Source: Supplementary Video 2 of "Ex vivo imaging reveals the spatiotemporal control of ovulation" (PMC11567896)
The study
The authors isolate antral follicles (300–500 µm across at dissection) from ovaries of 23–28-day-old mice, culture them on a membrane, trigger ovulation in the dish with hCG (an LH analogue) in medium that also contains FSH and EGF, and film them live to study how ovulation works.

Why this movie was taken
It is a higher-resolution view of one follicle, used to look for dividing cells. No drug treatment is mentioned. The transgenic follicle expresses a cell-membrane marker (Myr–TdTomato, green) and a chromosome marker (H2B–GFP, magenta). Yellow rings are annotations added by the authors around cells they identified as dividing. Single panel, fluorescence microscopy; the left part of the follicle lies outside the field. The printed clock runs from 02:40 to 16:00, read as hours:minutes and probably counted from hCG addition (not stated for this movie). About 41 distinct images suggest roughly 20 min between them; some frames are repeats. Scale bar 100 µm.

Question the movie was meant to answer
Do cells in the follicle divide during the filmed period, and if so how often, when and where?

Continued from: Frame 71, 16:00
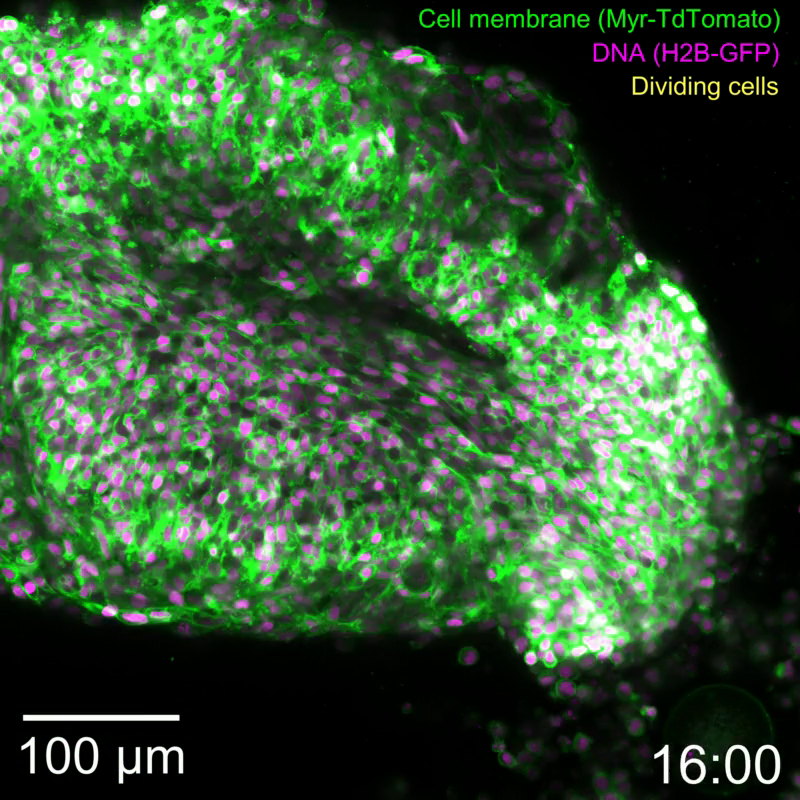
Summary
HCG, with FSH and EGF, drives an antral follicle to swell, contract and release its oocyte. Granulosa and cumulus cells probably supply the expanding matrix, while theca muscle probably supplies the squeeze; the study supports these mechanisms, but the two reporters cannot show them. From 02:40 to about 07:20 the wall moved outward by some 35–40 µm and the inner cells loosened, with very little mitosis. Expansion then paused. From about 09:00, and clearly by 10:00, opposite edges drew in. By 11:20 the flanks had thickened and narrowed, leaving a dome at the far end that was already turning outward. It bulged strongly from 11:40, and by 12:40 its wall was one or two cell layers over pockets of loosened cells. Whole cells lay outside by 13:00. By 13:20 the dome's lower wall was gone and the oocyte was outside, a sphere about 70 µm wide with its chromosomes in a compact bar, as on a meiotic plate. By 16:00 the follicle had tightened further, the antrum was apparently a slit, and granulosa cells partly plugged the opening.

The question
Yes, cells divide, but rarely. Across the whole movie the authors ring five cells: one in the outer shell at 04:20, which has two daughter nuclei by 04:40; two at 08:00, at the inner mural margin and in the interior; and two interior cells at 08:40, the upper one leaving two daughters by 09:00. The rings are not complete. At least six more cells show convincing mitotic chromatin without a ring: at 04:40, 07:00 and 09:00, two at 11:20, and one at 11:40. Division therefore continues into contraction; after rupture there are only ambiguous figures. Most dividers lie in the loose interior, probably cumulus, with at least one in the mural layer and one in the theca or stroma. Well over a thousand nuclei are in view, so division is unlikely to drive expansion or release. A true rate cannot be given, because 20-minute sampling can miss brief mitoses, one plane misses most cells, the crowded mural layer hides figures, and there is no comparison without hCG.

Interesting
The future exit was recognisable early. A dome formed by 11:20, more than an hour and a half before cells escaped there, while elongated cells thickened the flanks. Uneven muscle or wall stiffness could select the site. The sequence is clear, the cause a guess. Label smooth muscle actin, map stiffness, or relax the muscle locally.

The dome's cells parted before its wall opened. Pockets enlarged from 12:20, merged at 13:00, and the wall was gone by 13:20. Local matrix digestion or pressurised fluid could be responsible. I am moderately sure the gaps are real, since one section could exaggerate them. Image in 3D with hyaluronan or protease-activity probes, and inhibit proteases.

Interior cells aligned into streams toward the opening, from about 13:20 to 16:00. They could be dragged by flow or migrating; in other work LH makes some mural granulosa cells migrate inward before ovulation (PMC13271095), so active movement is plausible. Alignment is clear; the mechanism is not. Track cells at short intervals, block contraction or actin-driven migration, and follow luteal markers.

